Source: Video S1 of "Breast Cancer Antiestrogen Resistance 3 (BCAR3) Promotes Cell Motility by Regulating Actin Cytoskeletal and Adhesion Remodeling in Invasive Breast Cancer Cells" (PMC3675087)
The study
The authors change the level of BCAR3 in cultured human breast cancer cells, by siRNA knockdown or by overexpression, and examine the cell edge, actin, adhesions to the substrate and the activity of the GTPases Rac1 and RhoA.

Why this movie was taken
It is the control for a knockdown experiment. BT549 cells, an invasive breast cancer line with high BCAR3, were transfected with a non-targeting control siRNA, so BCAR3 is not depleted. They were plated on fibronectin (10 µg/ml) for 4 hours, then filmed live at 37°C. Single panel, phase contrast, greyscale; no fluorescent marker. The caption gives one frame every 5 s for 12.5 min; the file has 168 frames, slightly more than that implies, so exact timing per frame is uncertain. No clock or scale bar is visible in the first and last frames.

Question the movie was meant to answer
How does the outline of a control cell behave over several minutes, where does its edge change, by how much and how quickly, as a baseline for cells with BCAR3 depleted?

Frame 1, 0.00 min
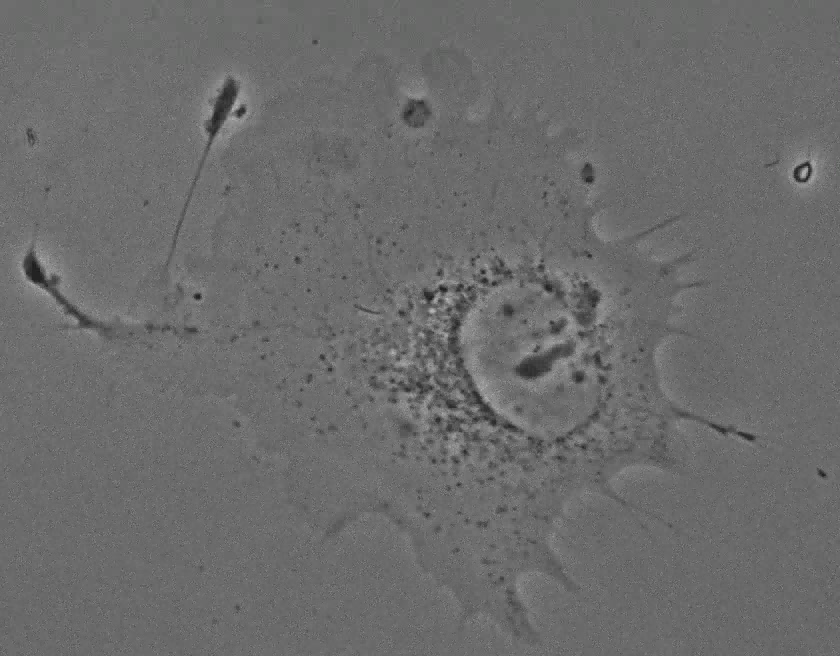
A single BT549 cell has spread very thin on fibronectin, gripping it through integrin adhesions, and its outline reflects a contest between forces at the edge. In migrating cells generally, Rac1 drives branched actin assembly that pushes the membrane out, while RhoA drives myosin contraction that pulls it in; adhesions decide whether new ground is held. BCAR3 binds the adhesion scaffold p130Cas and so could influence both sides. Here BCAR3 is still present, so this cell sets the baseline for edge movement.

The cell already looks asymmetric. The nucleus, with its dense nucleoli, lies off-centre, with granular organelles (probably mitochondria and vesicles) crowded mainly on the side facing a broad, faint lamella. That sheet is so thin that its margin barely shows in phase contrast; its rounded lobes at the top may be protrusions. On the nuclear side and below, the edge bows inward between pointed anchors and slender fibres, as expected where cortical tension pulls between fixed adhesions, and the fibres may be remnants of earlier retraction. The long, bulb-tipped strands by the broad lamella could be tethered cell extensions or remnants left by other cells.

One frame cannot show which margins are advancing or withdrawing, so polarity remains a guess.

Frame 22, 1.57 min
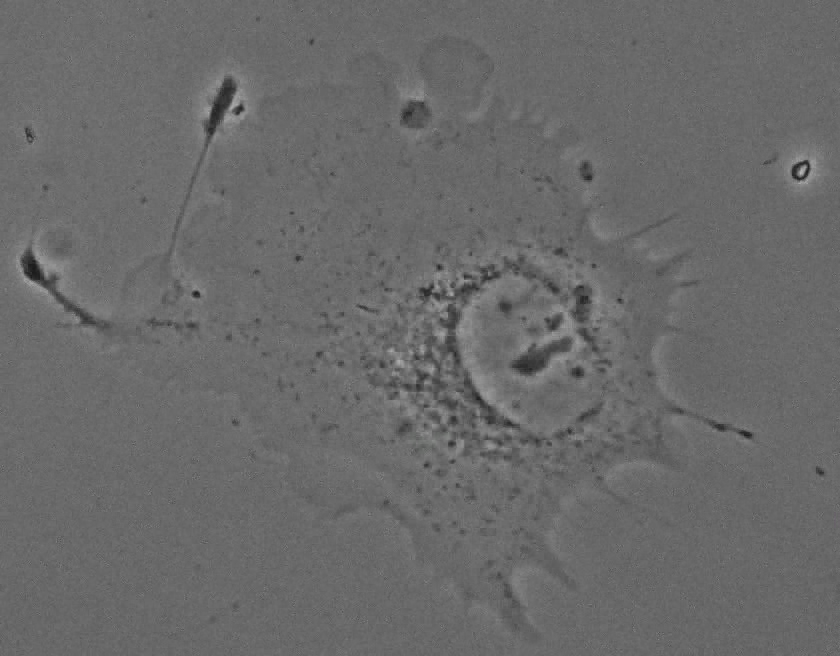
The cell is pushing out membrane in several separate patches while one sector of its outline gives way. One rounded lobe at the top of the broad lamella enlarges steadily, moving outward by roughly a twentieth of the nuclear length and widening by about twice that, so its rim becomes distinct. The lamella edge facing the upright strand also advances, narrowing the gap between them, and a thin, curved sheet emerges where the strands meet. Smooth, gradual spreading of flat sheets fits branched actin assembly, probably driven by local Rac1 activity, better than pressure-driven blebbing, which usually inflates within seconds.

The pointed projection on the concave margin between the lower tip and the broad lamella draws back slightly, by a twentieth to a tenth of the nuclear length. Contraction or loss of adhesion could do this. On the scalloped margin beside the nucleus the anchors hold, while the membrane between the short spikes creeps forward a little. Adhesion and tension therefore appear nearly balanced there, and protrusion is not limited to the lamella side. The nucleus has barely moved. The organelles' loss of sharpness in some frames is probably focus. Whether the new lobes will be held by adhesions is not yet clear.

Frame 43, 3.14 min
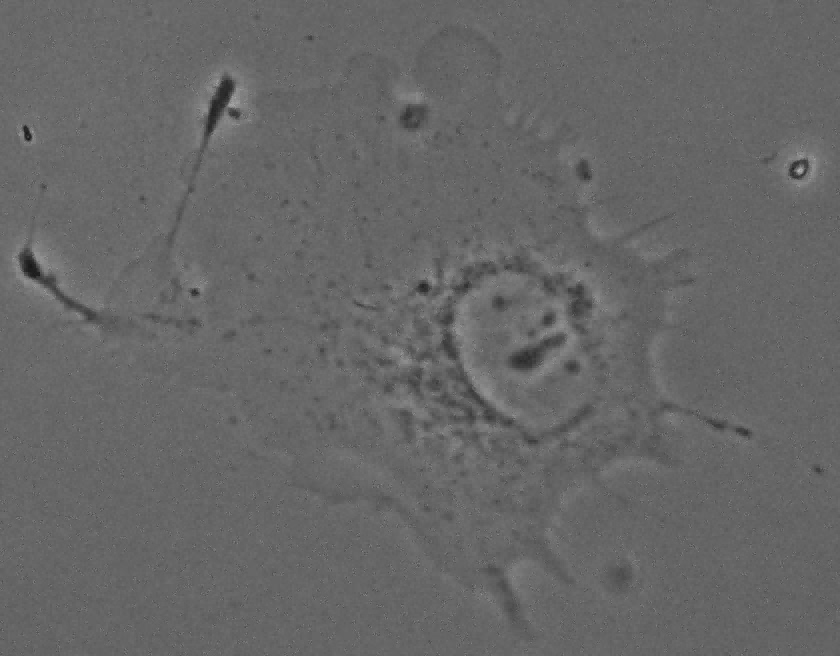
The cell keeps extending the sheets it was already building, and it withdraws part of the opposite margin. The fastest gain is beside the upright strand, where the lamella closes the remaining gap and reaches the strand by about 2.4 min. The main lobe at the top advances more slowly, by about a twentieth of the nuclear length, and broadens, while the notch at its base facing the small spikes fills with membrane. The neighbouring lobe becomes rounder and clearer with little gain. Such sustained advance fits continued branched actin assembly, and new adhesions probably stop contraction from pulling the lobes back, though phase contrast shows neither.

The thin sheet between the two bulb-tipped strands moves a little farther along them. The strands could be attached extensions of this cell, but the sheet could equally be spreading along foreign remnants.

On the concave margin leading to the lower tip, the pointed projection disappears and the edge there moves inward by about a tenth of the nuclear length. This is the first clear retraction, and contractile tension or a released adhesion could explain it.

The scalloped margin holds its anchors, with membrane filling in between its short spikes. The nucleus has shifted by only a few hundredths of its length. A dark, round body crossing the cytoplasm passes beyond the cell edge, so it is floating debris, not a vesicle.

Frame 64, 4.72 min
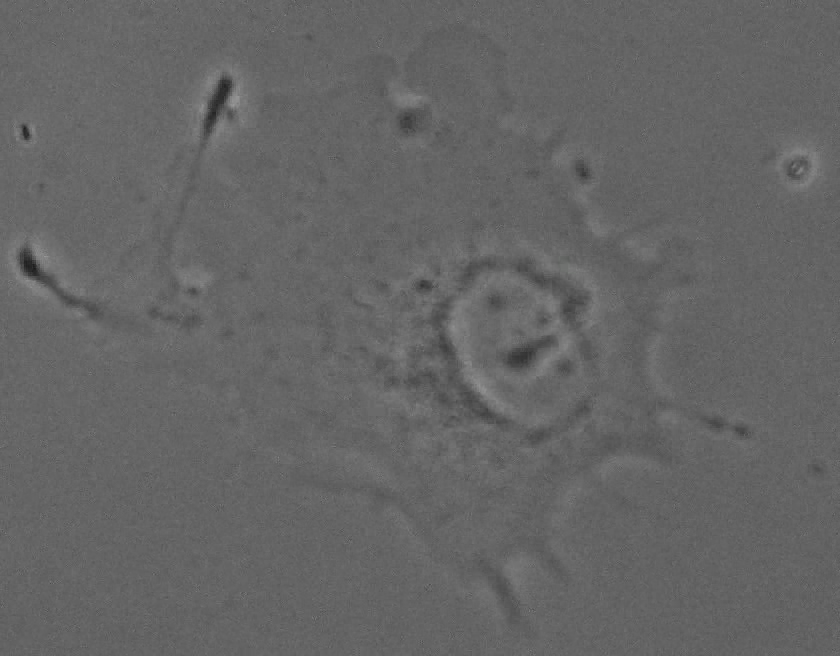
The cell's main protrusion is now spreading sideways more than forward. The large lobe at the top of the lamella widens by nearly a tenth of the nuclear length while its tip gains almost nothing, and its smooth rim becomes flatter and slightly irregular. The neighbouring lobe also changes shape and leans toward it, narrowing the gap between them. Actin assembly at the tip is probably now balanced by membrane tension and rearward flow, while the flanks still grow. The lobe has not been withdrawn, so adhesions may be holding it, although they cannot be seen.

The lamella that reached the upright strand spreads past it, since a faint margin appears on the strand's far side and moves away from it. On the nuclear side, membrane joins two short spikes into one small, flat block. Branched actin is probably filling in between them, so this side is protruding too. The softer focus explains the fading organelles.

The concave margin near the lower tip withdraws a little more, by up to about a twentieth of the nuclear length, and the notch beside the tip deepens slightly. The nucleus drifts slowly toward the broad lamella, now by about a twentieth of its length since the start, while the nuclear-side anchors persist. Edge remodelling remains local, with only this slight internal shift.

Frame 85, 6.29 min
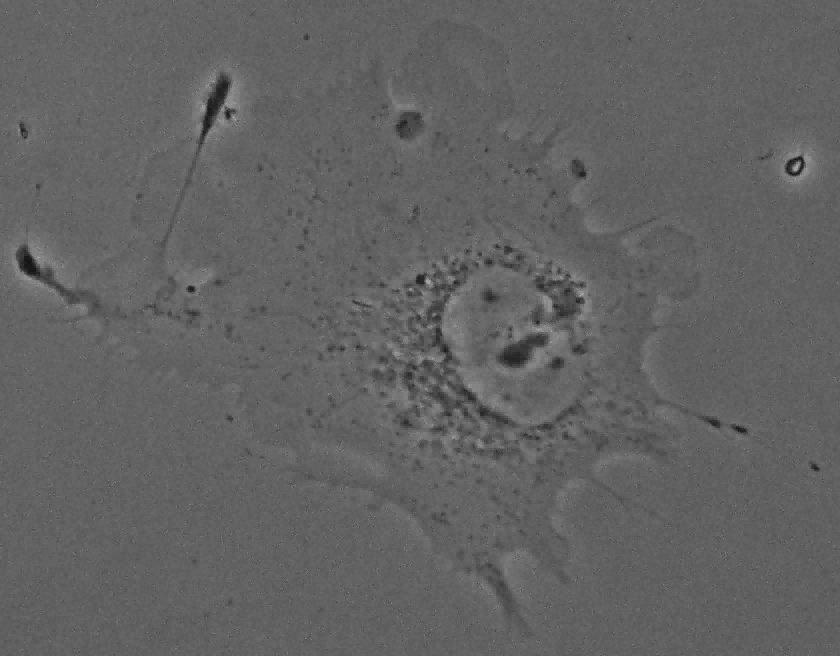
The cell keeps protruding in local patches, and it begins to withdraw a lobe it had held. On the nuclear side, the small block formed between the short spikes rounds into a thin lobe, spreading along both flanks by about a tenth of the nuclear length while its outer rim gains little. Branched actin is probably assembling at several separate sites, so protrusion is not confined to the broad lamella.

Beyond the upright strand, the veil bulges outward by a little more than a tenth of the nuclear length, and its sheet is continuous with the lamella. The lamella has therefore spread across the strand, which could belong to this cell or be a remnant. The main top lobe gains very little at its tip. Its smaller neighbour is replaced by a ragged, spiky edge that lies about a tenth of the nuclear length farther in. This is a real withdrawal, and local contraction or weakened adhesion probably outpaces actin assembly there.

The small spikes and perinuclear organelles reappear with focus, so their fading was optical. The concave margin near the lower tip continues its slow retreat, by about a twentieth of the nuclear length. The nucleus keeps drifting toward the broad lamella and has now moved by about a fourteenth of its length, while the main anchors hold.

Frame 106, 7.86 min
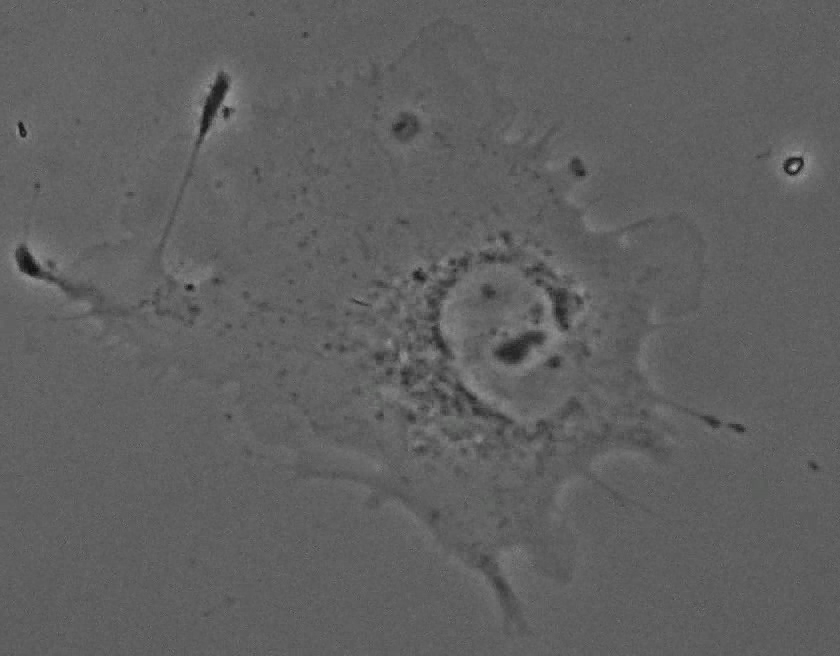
The cell protrudes most clearly on its nuclear side while part of its top lobe collapses inward. The thin lobe beside the long spike advances its rim by roughly a twentieth of the nuclear length, and the sheet spreads up to the spike and down toward the neighbouring inward curve. Steady widening over more than a minute fits branched actin assembly, probably with Rac1 active locally. The spike may act as a rib along which the membrane fills in.

Near the lower tip, a pointed projection also broadens into a small flat lobe, so part of the scalloped margin can switch from holding to protruding.

The main top lobe keeps its tip, but its flank facing the small spikes pulls back by about a tenth of the nuclear length in less than a minute, near 7 to 7.5 min, leaving an angular outline. That is faster than most of the cell's advances, as expected if adhesions under the flank let go and contraction or membrane tension takes over. The ragged edge next to the lobe also recedes, as does the concave margin near the lower tip, each by about a twentieth.

Organelles beside the nucleus look more compact, but focus is drifting. The nucleus barely moves in this interval. Protrusion and retraction now occur together in different sectors, without coherent cell translocation.

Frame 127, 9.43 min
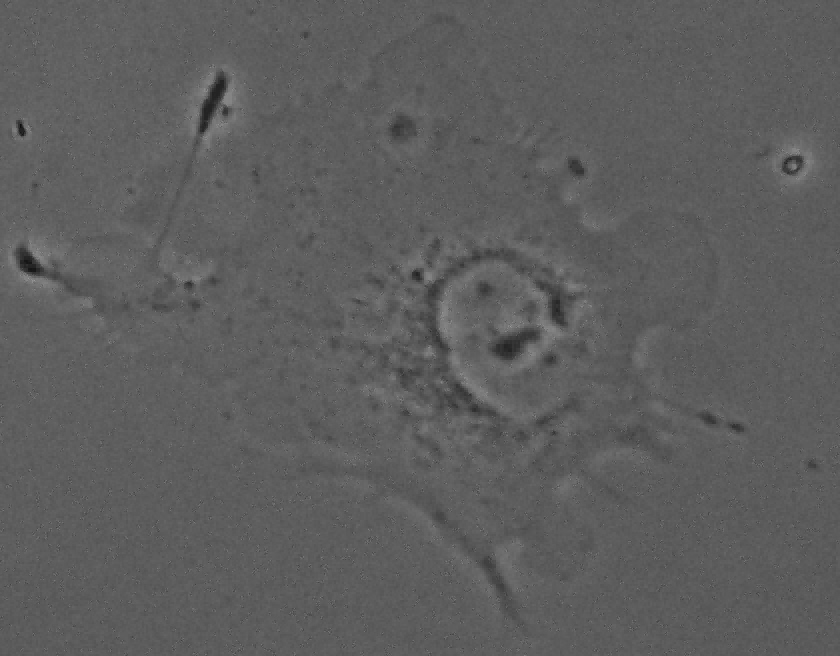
The cell is gaining most ground on its nuclear side, where two separate lobes spread, while it gives up ground along the upper lamella and the concave lower margin. The lobe by the long spike advances by nearly a tenth of the nuclear length, faster than before, and its margin becomes rounder. The spike along its upper edge no longer stands out, which fits membrane filling in around it, although softer focus also lowers contrast. Near the lower tip, the small lobe widens by about a tenth toward the neighbouring inward curve. Both move gradually, as expected if branched actin is assembling locally.

The veil between the strands bows outward slightly. The veil beyond the upright strand stops advancing instead, becoming darker and ragged as its rim draws back a little, probably because the sheet is thickening or ruffling as it loosens from the substrate. The main top lobe keeps its tip, but the flank facing the small spikes recedes by a further twentieth of the nuclear length. The ragged margin on its other side and the concave lower margin retreat by similar amounts.

The nucleus moves on toward the broad lamella by about a fiftieth of its length, while the main anchors hold. With gains on the nuclear side roughly matched in kind by losses elsewhere, the cell is redistributing its edge rather than simply spreading.

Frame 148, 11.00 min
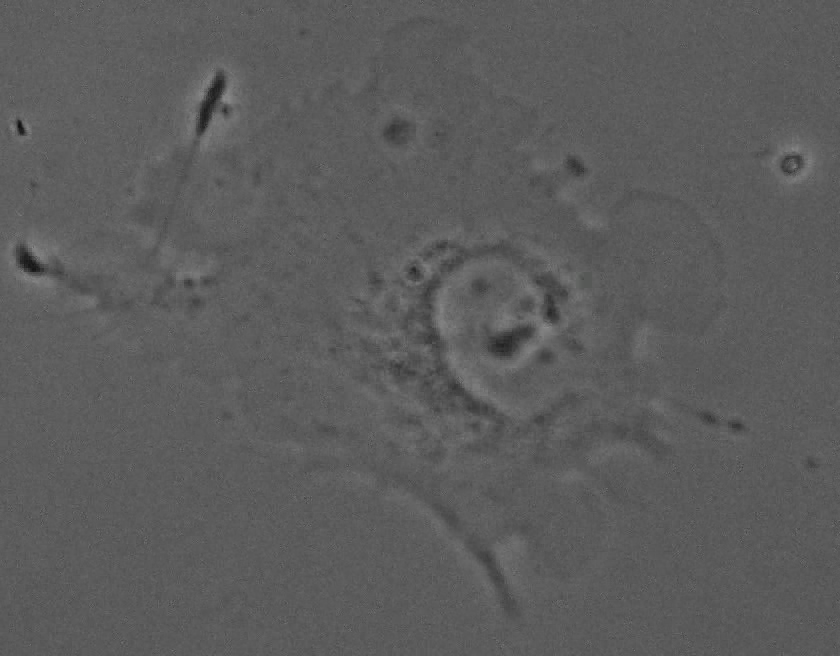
The cell keeps advancing its nuclear-side lobes but redirects where they grow. The lobe by the long spike gains little at its outermost rim, while its flank facing the spike spreads by roughly a tenth of the nuclear length and becomes a smooth arc. The small lobe near the lower tip widens by a similar amount, although its rim is faint. Branched actin is probably assembling along these flanks, as the main top lobe also appeared to do earlier when its tip stalled.

That top lobe changes shape by opposite movements on its two sides. Membrane fills its flank toward the ragged margin, while the flank facing the small spikes withdraws by a further twentieth of the nuclear length. Beyond that receding flank, a new flat lobe replaces the small spikes and advances by more than a tenth, so a margin can retract and protrude at neighbouring points.

The veil along the upright strand stays dark and ragged, with its rim slightly farther in. The ragged upper margin and the concave lower margin also continue inward, each by about a twentieth. The main anchors hold, but the nucleus shifts again toward the broad lamella, by about a fortieth of its length. Protrusion and retraction continuing side by side fit remodelling of the outline better than uniform spreading.

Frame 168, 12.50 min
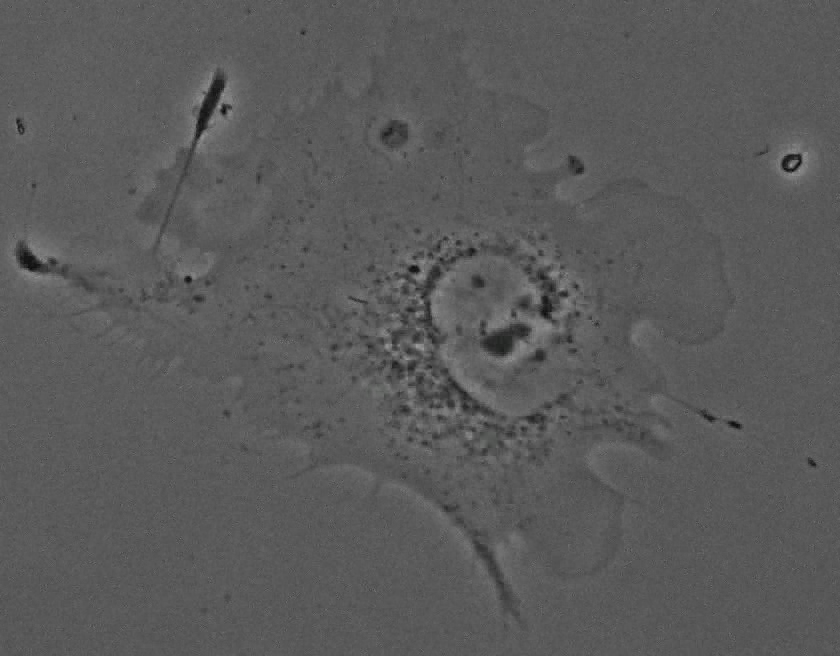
The cell is still extending its nuclear side, mostly by broadening lobes it has already built. The lobe above the scalloped margin spreads along its lower flank by up to roughly a twentieth of the nuclear length, and its outer rim gains less. The lobe near the lower tip advances by about a tenth toward the neighbouring inward curve, and the new lobe beside the main top lobe grows by nearly as much. Local branched-actin assembly remains the likely driver. No spike stands out along the upper edge of the nuclear-side lobe even in sharp focus, supporting the idea that membrane filled in around it.

The sudden appearance of discrete perinuclear granules is optical, not organelle formation. The main top lobe is now narrowed by withdrawal of the flank facing its new neighbour. The ragged upper margin, the veil beyond the upright strand and the concave lower margin each draw in slightly more. Fine fibres cross that lower curve and fringe the margin below the strands, fitting adhesive tethers left during retraction.

The nucleus ends about a seventh of its length closer to the broad lamella than it began, while the main anchors hold. This control cell's baseline is slow, patchy protrusion with clear retraction in other sectors, over minutes and without coherent translocation; Rac1, RhoA and adhesion activity remain inferred.

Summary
A BT549 cell on fibronectin reshapes its outline by pushing membrane out in some sectors and withdrawing it in others. Branched actin, myosin contraction and adhesions probably set that balance, but none is visible here. The broad lamella closes the gap to the upright strand by about 2.4 min, spreads past it until about 7.5 min, then thickens and draws back slightly there. The top lobe advances by 3.14 min and broadens to 6.29 min; its flank facing the small spikes then withdraws, quickly at first, while a new lobe replaces those spikes after about 8.5 min. The rest of the upper lamella margin recedes from about 4.5 min.

On the nuclear side, membrane fills in between short spikes from the start, forms a rounded lobe by 6.29 min and keeps growing. Another lobe, near the lower tip, appears by 7.86 min and fills a former inward curve. The concave margin between the lower tip and the broad lamella loses a pointed projection by 3.14 min and becomes one smooth, deep arc. The nucleus moves gradually, by roughly a seventh of its length, toward the broad lamella. The cell is therefore remodelling in several directions, without coherent whole-cell migration.

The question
Partly answered. The control edge moves in local patches over minutes. The nuclear-side lobe gains about a sixth of a nuclear length by 6.29 min and a third or slightly more by 12.50 min; the lower lobe gains about a third, mostly after 7.86 min. Both keep their gains. The concave lower margin withdraws steadily by a quarter to a third over the movie, and the upper lamella margin by about a quarter after 4.5 min. The quickest changes are the lamella's advance to the upright strand, about a fifth of a nuclear length in 1.5 min, and the top lobe's flank collapse, about a tenth in under a minute. The fibre extending from the nuclear side and the lower tip hold. These distances are approximate: there is no scale bar, timing is uncertain, and focus drift blurs thin rims. One control cell cannot show BCAR3's effect.

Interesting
1. A dark, round body near the top margin travels inward by roughly a sixth of a nuclear length, while debris outside the cell stays fixed. It starts before the neighbouring margin retracts, so retraction alone does not explain it. It could be a particle carried on the cell surface by rearward actin flow, or an internalised vesicle. The movement is clear, its cause uncertain. Surface-bound beads with labelled actin would test it.

2. The nucleus shifts away from the growing nuclear-side lobe, and its nucleoli turn together by about 7°. A shallow notch also appears in the nuclear outline late in the movie. Cytoskeletal pulling or changing tension could cause these changes. The shift is clear; the small rotation and the notch are less certain because focus changes. Tracking labelled nuclei with and without myosin or microtubule inhibitors would help.

3. Flat lobes replace spiky or concave margins at several sites, so spikes or their adhesions might guide lamellipodia. The replacement is clear, guidance speculative. In rat fibroblasts on fibronectin, adhesions along filopodia lengthen when a lamellipodium overruns them (PMC4167701). Imaging labelled actin and paxillin, with Arp2/3 inhibition, would show whether spikes or adhesions precede sheets and whether branched actin is needed.

